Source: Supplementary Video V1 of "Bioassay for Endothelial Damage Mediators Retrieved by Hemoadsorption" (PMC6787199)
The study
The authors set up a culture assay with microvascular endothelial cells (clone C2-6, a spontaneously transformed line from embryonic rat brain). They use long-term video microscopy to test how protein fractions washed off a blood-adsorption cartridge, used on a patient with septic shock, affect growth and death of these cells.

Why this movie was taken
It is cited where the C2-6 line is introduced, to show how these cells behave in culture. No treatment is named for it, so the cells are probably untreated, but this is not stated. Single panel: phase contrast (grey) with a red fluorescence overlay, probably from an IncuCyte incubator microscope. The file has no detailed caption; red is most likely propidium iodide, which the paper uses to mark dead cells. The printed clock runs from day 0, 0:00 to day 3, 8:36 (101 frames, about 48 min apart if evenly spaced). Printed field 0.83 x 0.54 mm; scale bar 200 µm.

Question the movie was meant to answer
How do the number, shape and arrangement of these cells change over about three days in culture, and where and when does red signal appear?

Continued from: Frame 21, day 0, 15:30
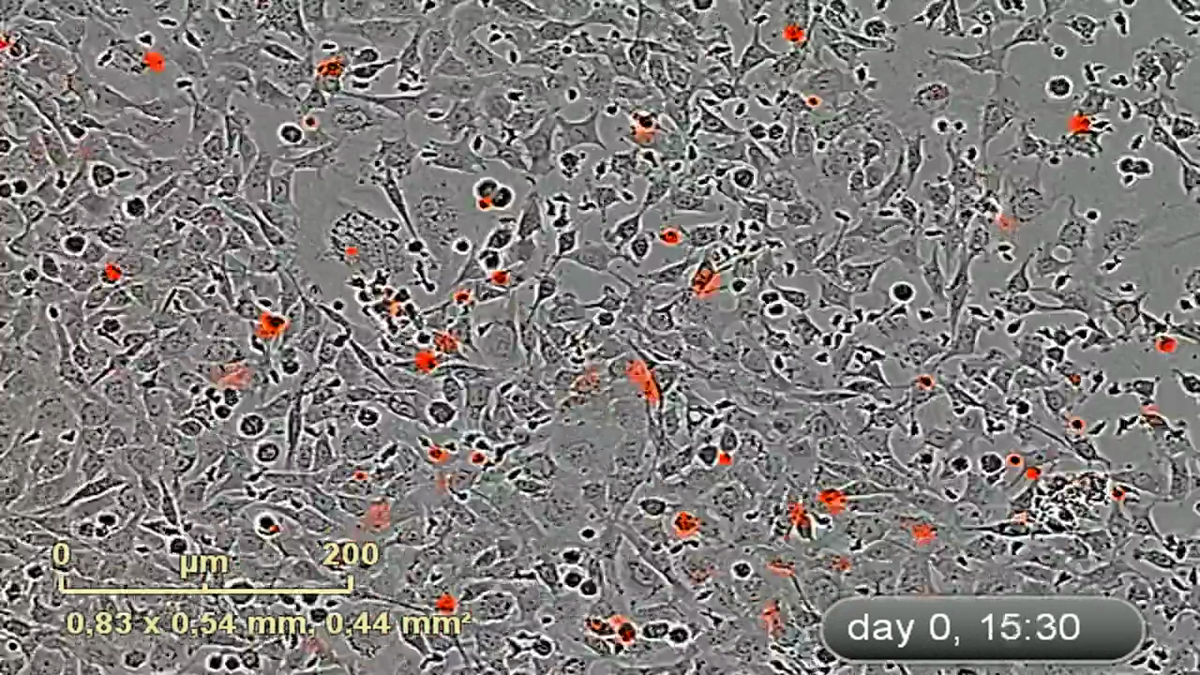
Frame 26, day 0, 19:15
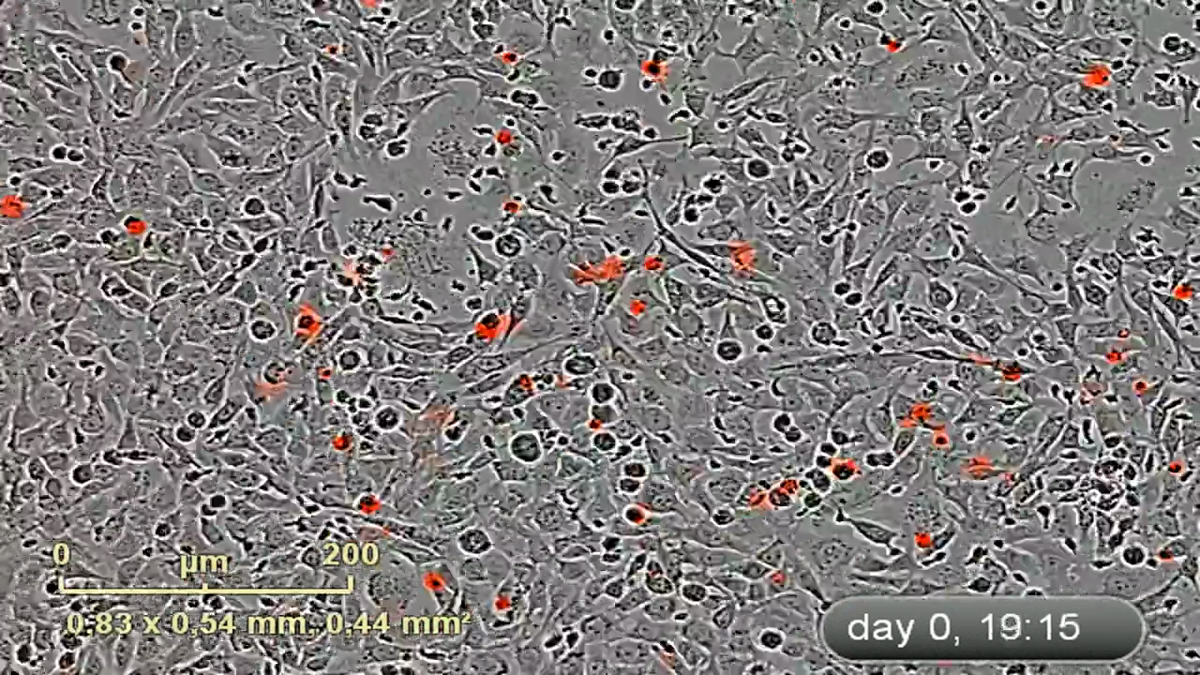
The culture appears to be entering a local burst of division. Large, round, unlabelled cells, about 15–25 µm across, roughly triple below and right of the centre, from about three to ten by 18:30–19:15, and several lie as touching pairs; the rest of the field changes much less. Mitotic rounding is the likeliest reading, and fresh medium earlier, if it was changed, may have helped cells enter the cycle. Detachment before death could also round cells; the lack of a matching rise in label argues against widespread membrane failure so far.

The pale patch just below the centre, easily mistaken for an open pocket, holds a nucleus: it is mostly one broad, very flat cell. Neighbours narrow and align along it by 17:00, and by 17:45 it no longer stands out, so cells are crowding over covered ground more than closing a gap. Bare substrate shrinks from about 4 to 1% of the field. The zone beside the large granular cell stays clear of other cells, so the sheet is still uneven.

Living cells keep gathering dead material: left of the centre, a compact labelled mass and a paler patch draw together from 17:45 and merge beside a dark cell by 19:15. Elsewhere label lies along the sides of round cells rather than filling them, as carried or engulfed debris would.

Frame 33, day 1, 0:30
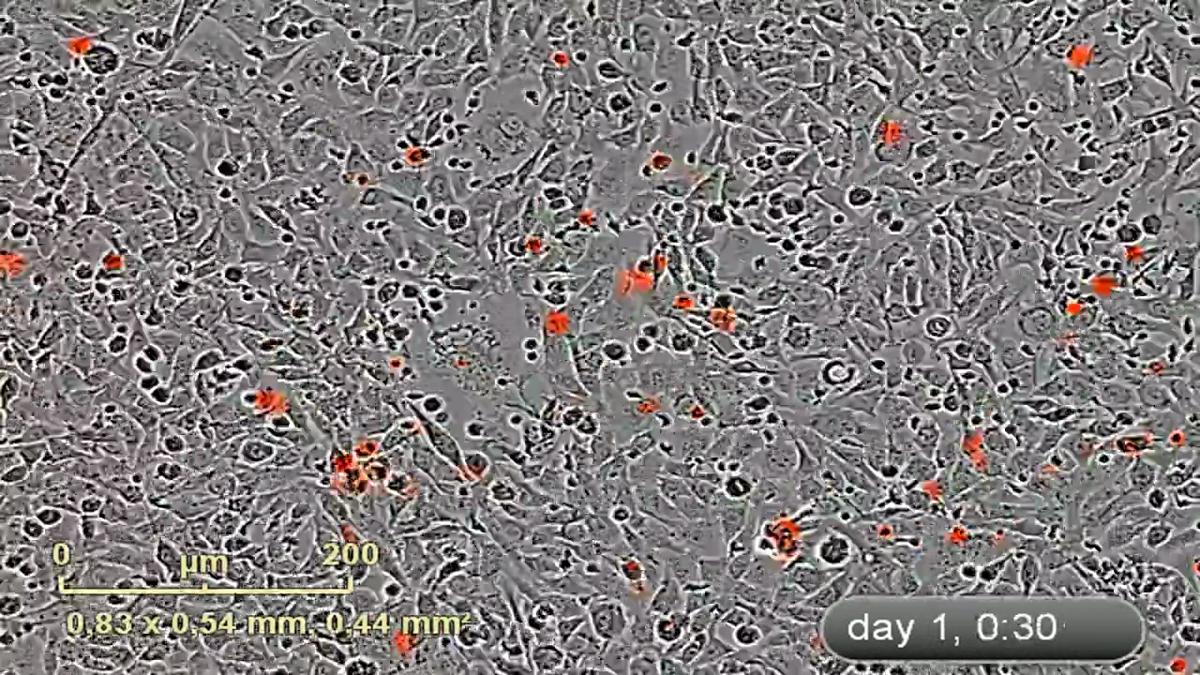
The round-cell burst of 19:15 now looks more like division than death. Below and right of the centre, the large round cells fall from about ten to two or three by 20:45–21:30, while pairs and small groups of smaller round cells appear nearby. By 23:00 flat polygonal cells occupy much of that area, as expected if daughters respread. I cannot trace each mother to its daughters, but label does not rise to match, which argues against mass membrane failure.

New cells and migration bring the sheet close to confluence: the open ground toward the upper right is mostly covered by 0:30. Beneath the large granular cell, however, a clear pocket widens by 21:30. It may be bare ground left as neighbours retract, or the cell's own very flat margin. The granular centre then moves into it between 23:00 and 23:45, its labelled spot still travelling with it.

Labelled bodies also gather with compact unlabelled cells into two persistent clusters, lower left and lower right. Moving neighbours probably sweep them together, though fresh deaths inside the clusters cannot be excluded.

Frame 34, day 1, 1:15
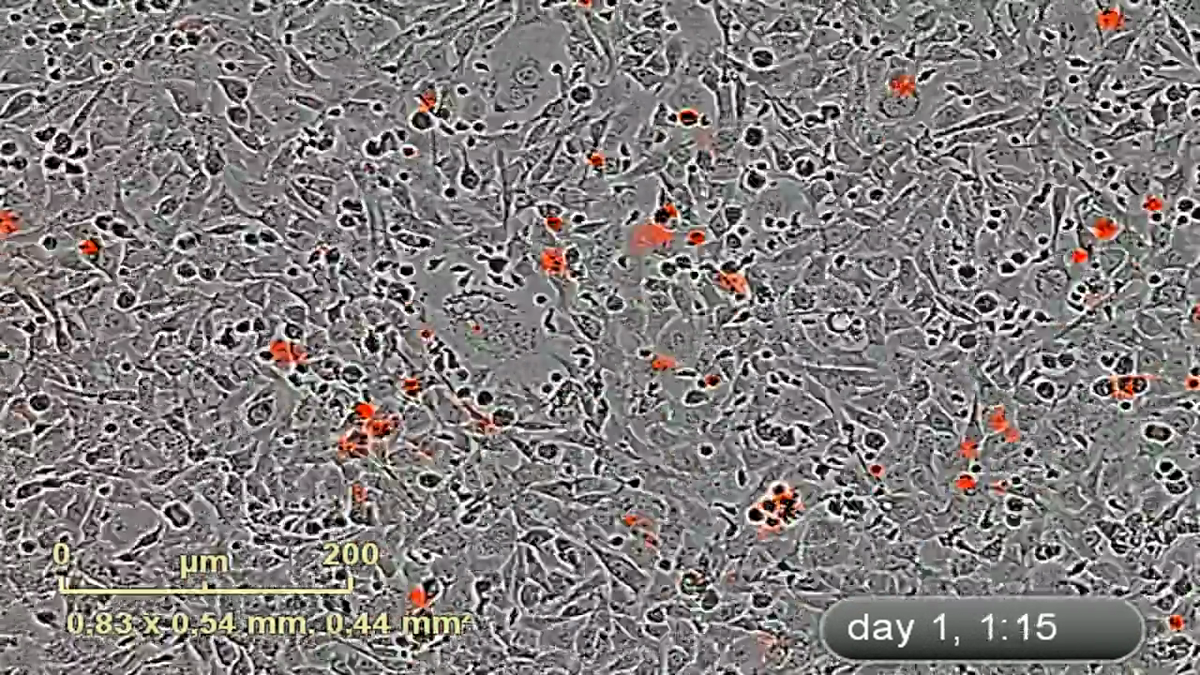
The large granular cell is spreading further, and its surroundings show how the last clear pocket closes. Its granule-rich interior broadens, its pale surround is now wider toward the lower right, and faint streaks there suggest a thin actin-driven lamella. Spindle cells press in along the opposite side. The pocket is therefore probably, at least in part, its very flat margin. The labelled spot stays near its centre. A second very broad, flat cell with a clear nucleus lies above, so the sheet contains some unusually large cells, perhaps polyploid or ageing.

Dead material is still moving on the sheet. Beside the granular cell, a labelled mass and a smaller labelled body close from roughly 55 to 27 µm apart, independently of a whole-field shift, probably carried by crawling cells. The lower-right cluster now resolves into several dark round bodies with label between them, while a large round neighbour is no longer distinguishable; regrouping, division or fragmentation would fit. Label shows no clear rise.

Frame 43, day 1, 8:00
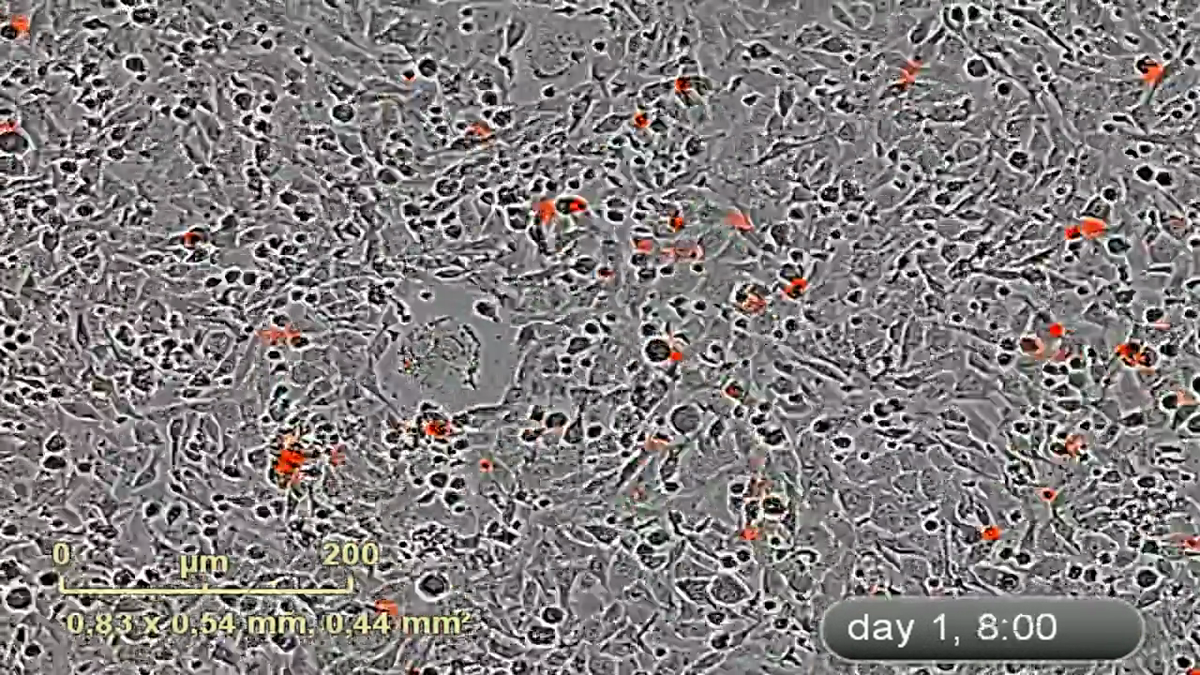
The large granular cell goes through a full cycle of rounding and respreading. It draws in to a sharp-edged oval by 3:30 and at 4:15 is a refractile ball 30–40 µm across with a bright halo, fully rounded while neighbours crowd its former ground. At 5:00 the halo is already dimming as it flattens, by 5:45 it is flat again, and by 8:00 it sits in a pale zone some 90 µm across, probably mostly its thin lamella. Rounding thus lasts only about 1–2 hours, and respreading argues against death. It returns as one cell, so failed division, which would leave it polyploid, is a plausible guess; simple loss and recovery of adhesion would look the same. A small labelled spot is present before and after, at the edge of the granular interior, so nuclear labelling is unlikely.

Across the field, round and compact unlabelled bodies become more numerous by 8:00, many touching in pairs or groups, suggesting renewed division in a crowded sheet. Clusters of small dark fragments below the granular cell could instead be dying cells. The lower-right cluster loosens and its label fades, and labelled area across the field falls by about a quarter. That probably reflects remains being dispersed, degraded or covered, not recovery of dead cells.

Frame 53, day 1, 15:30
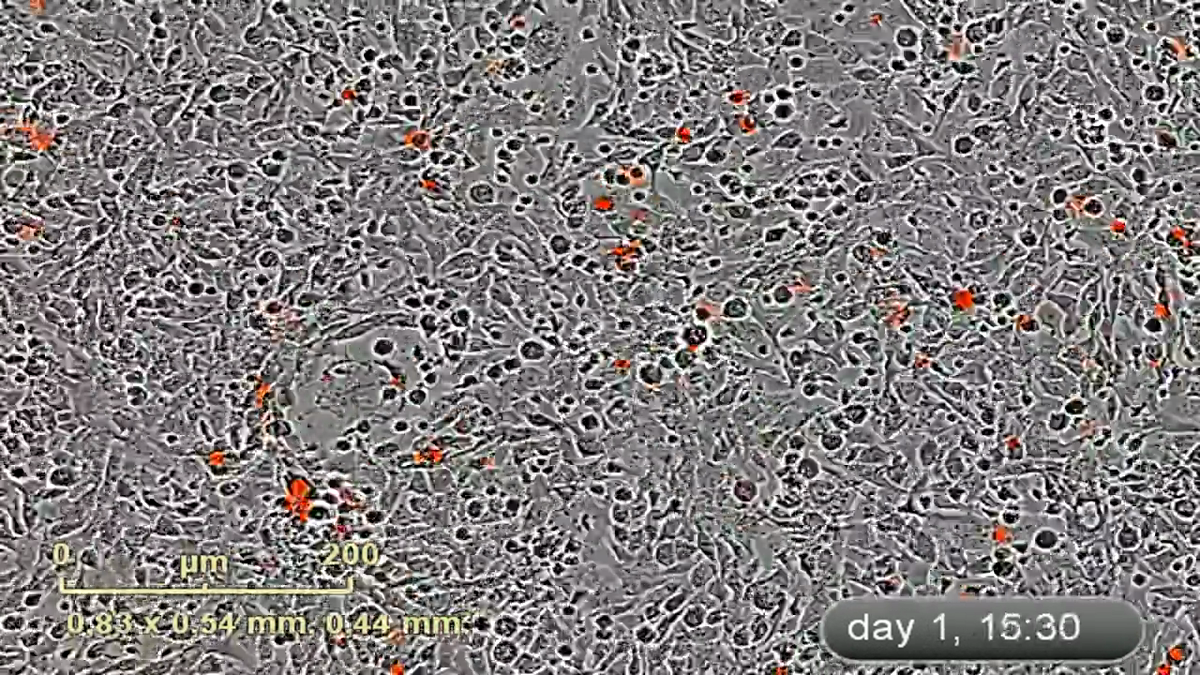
The culture keeps adding and packing cells rather than only spreading. Large round unlabelled cells peak at 9:30–10:15, the most widespread rounding so far, and on the lower right many lie in pairs and short rows. By 15:30 fewer stand out there, and narrow, tightly packed cells occupy the ground, as expected if daughters of the earlier rounding respread. Some round cells could instead have drifted off, and I cannot trace mothers to daughters.

The large granular cell loses its crisp outline from 10:15 as neighbours crowd in, leaving small pale pockets by 13:15. At 15:30 a broad, flat granular cell, probably the same one, lies about 65 µm toward the left, with compact bodies over its margin. So it remains motile, flattening again where space opens.

A few more compact labelled bodies appear on the right by 9:30, possibly local deaths, yet total labelled area still falls by nearly a fifth, so loss or covering of old label outweighs new death. One strongly labelled body there then travels about 75 µm from 11:45 to 15:30, farther than the whole-field shift, so crawling cells probably carry it.

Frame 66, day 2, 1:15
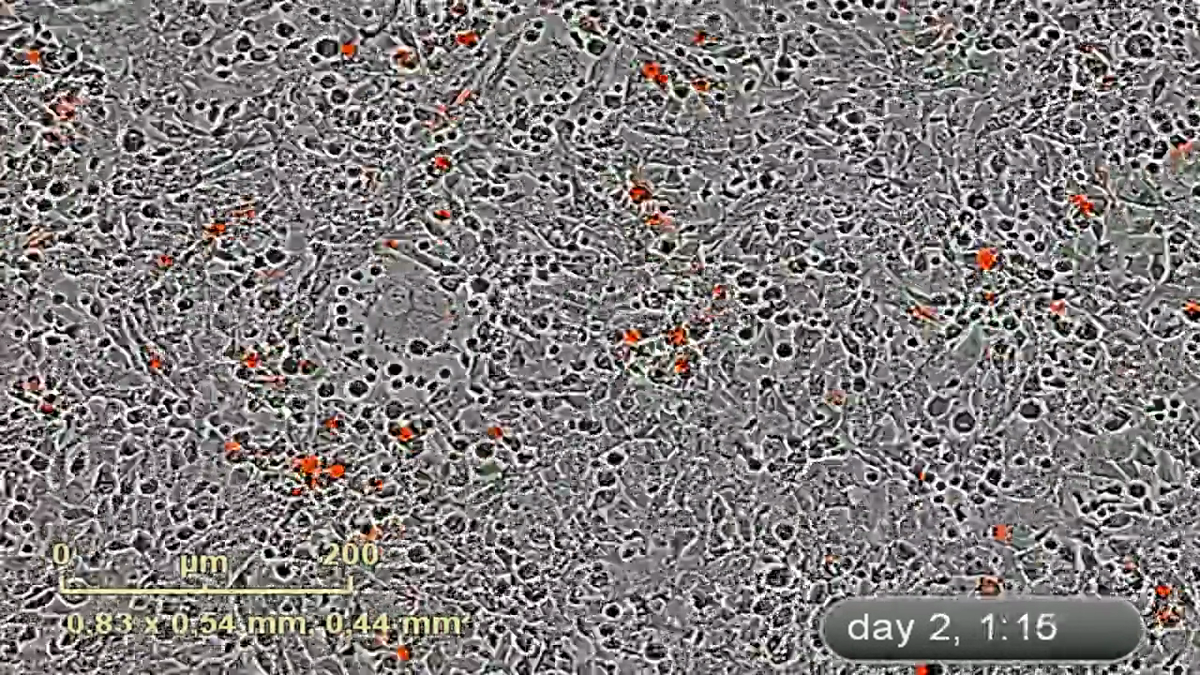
The crowded sheet keeps cycling cells through rounding and respreading. On the left, many round, unlabelled cells sit in groups at 17:00, but by 22:15 narrow spindles lie roughly parallel across much of that ground, as expected if cells divided and the daughters flattened and aligned in little space. Round and compact bodies are plentiful again at 1:15, so growth has not obviously stopped at confluence, though some may be extruded or loosely attached cells.

Label now appears at a few new sites on the left: small bodies turn up one after another from 16:15, draw together, form a row of three by 20:00 and persist, and others emerge from 22:15. These are probably local deaths in the crowd, or debris carried in. Total label nevertheless reaches its lowest level between about 18:30 and 23:00, roughly a third of its starting area. The strong mass below the granular cell splits into separate pieces by 22:15, so more labelled spots need not mean more death.

The granular cell stays flat and crawls about 50 µm up and right, away from that mass, while compact bodies gather over its trailing lower margin.

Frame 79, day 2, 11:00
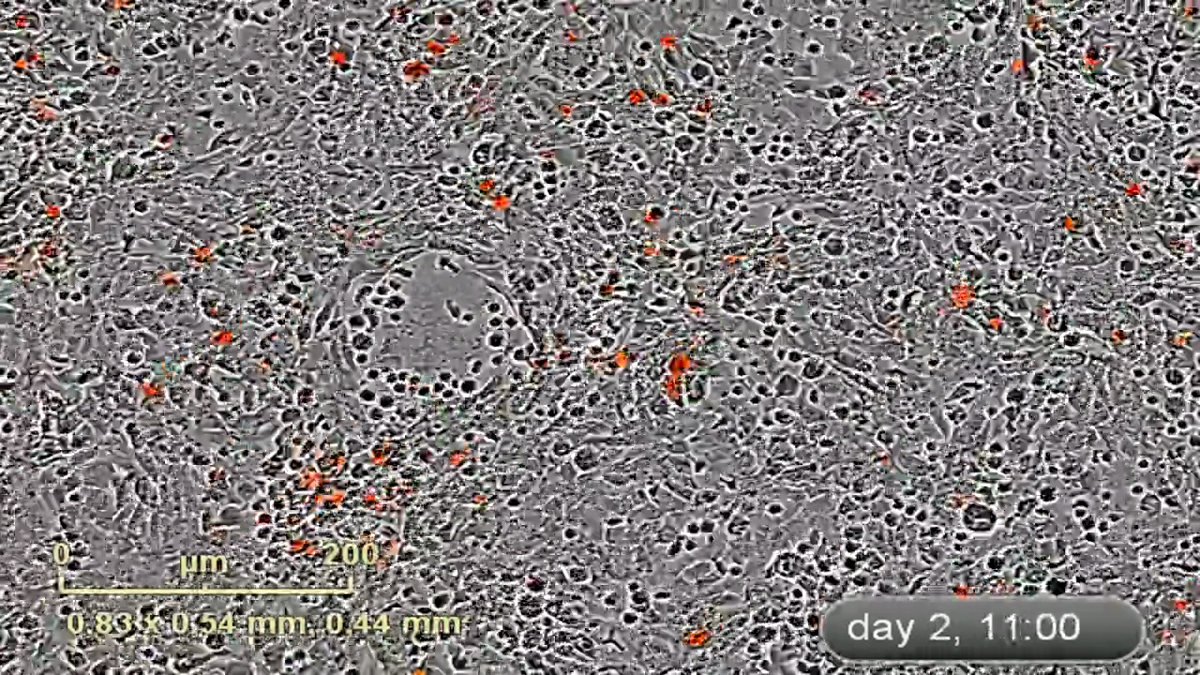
The crowded sheet is organising around the large granular cell, which spreads thinner while its neighbours wrap it. Its pale zone grows from roughly 95 to 120 µm across, the granular interior becomes smoother, and by 4:15 slender cells curve along its upper right side; by 9:30 they outline most of the circumference. Such alignment probably reflects crawling cells turning along a border they do not cross.

Compact unlabelled bodies, scattered at 1:15, line the inside of this border by 6:30–8:00, with the centre mostly clear. They may be loosely attached cells held on the flat lamella by taller neighbours, daughters of local divisions, or cells shed from the crowd. A fluid-lifted blister of the sheet could also shed them to its rim, so a single giant cell is no longer certain.

The long decline in label has ended. Below the pale zone, the strong mass disperses by 6:30 into many spots among compact bodies, and labelled area rises by about 30% across the field, including away from that mass. New deaths in the crowd are likely, although spreading of old debris could contribute.

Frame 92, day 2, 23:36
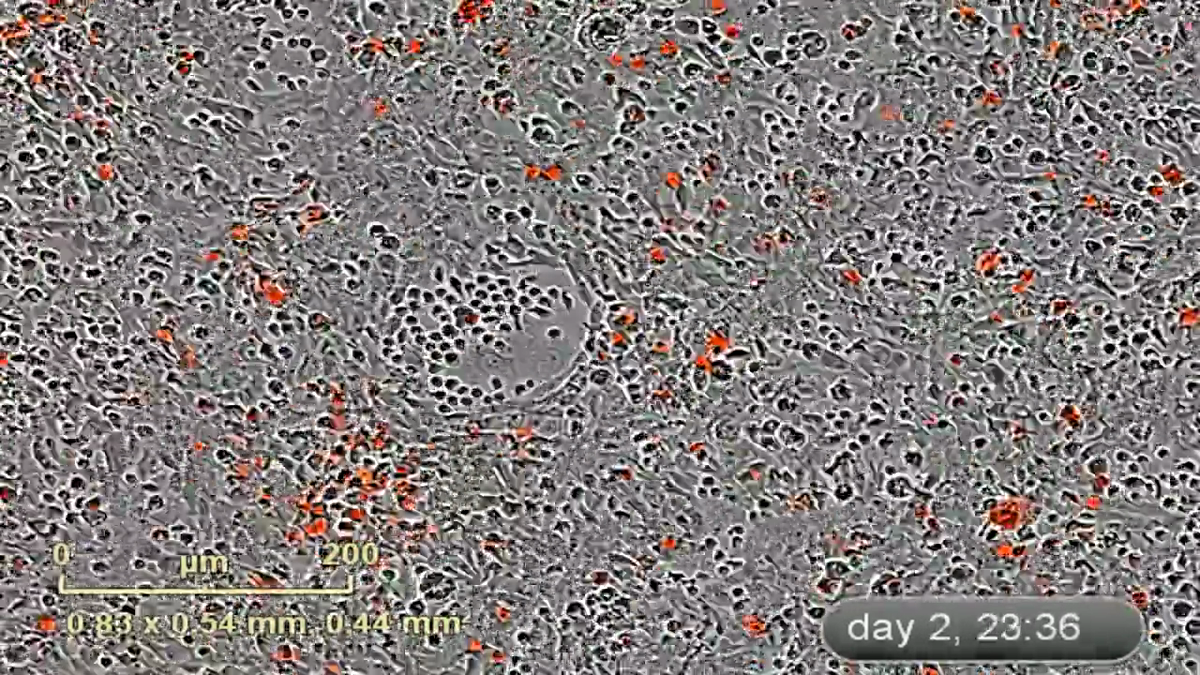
Cell death now becomes directly visible, and labelling climbs strongly: labelled area and the number of labelled patches both roughly double across the field, on left and right alike. A large cell near the lower right, about 25 µm across, turns granular by 14:36, rounds again, is still unlabelled and smaller at 22:36, and is filled with label by 23:36. A labelled body persisting just below makes its identity fairly secure, so its membrane probably failed after hours of stress. Crowding, spent medium or failed mitosis could be responsible; fragmentation and gathering of old debris may inflate the rise. The culture may also have been handled when the imaging interval changed after 11:00, but loose cells were not lost then.

Meanwhile, compact cells colonise the pale zone. They line its rim at 11:00, cross its centre as rods by 12:36, then nearly double in number, from about 30 to 57, and pack its left side, leaving a clear crescent on the right. Almost all exclude label, so most are probably alive, arriving from the crowd or dividing there; one small labelled body moves in among them. Similar nests form elsewhere, which makes a passive rim of shed cells less likely. They may be a loosely attached subpopulation resting on flatter cells.

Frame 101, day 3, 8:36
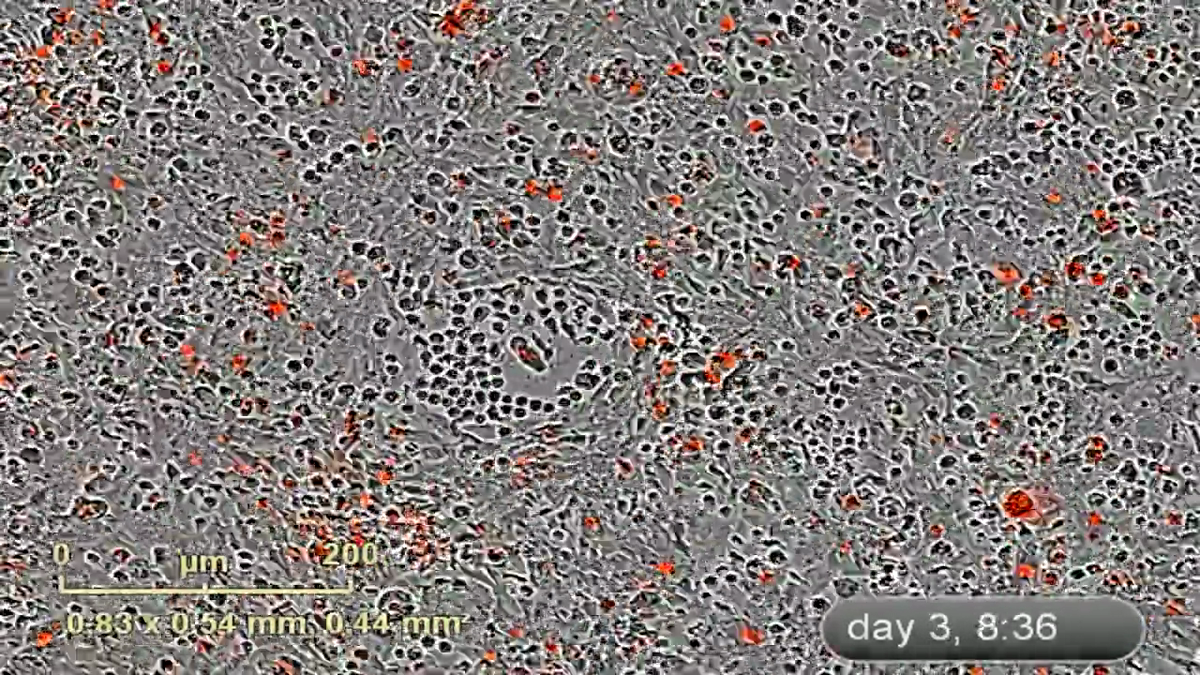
The compact cells go on filling the pale zone, which now looks like a nest of about 70 evenly sized, mostly unlabelled cells around a small clear patch. They spread from the left toward the right side and crowd along the lower margin, and similar nests persist elsewhere. With membranes still excluding the dye, most are probably alive, either dividing there or moving in.

The labelled body already lying among them is carried rightward through the nest, lengthening at times. By 7:36 it reaches the edge of the clear patch, and at 8:36 it lies inside as a sharp-edged oval granular body about 25 µm long. It is therefore more likely a dying cell, or a motile cell bearing debris, than the large granular cell drawing in its centre, though the last cannot be excluded.

The dead cell at lower right stays put with a dense labelled core, while paler label fans out beside it, suggesting leaking contents or remains smeared by neighbours. The lower-left mass fades, probably by dispersal or degradation. Labelling levels off, covering about as much area as at the start of the movie but now spread over many more small sites, so death is scattered through a culture that has gone from sparse to densely packed.

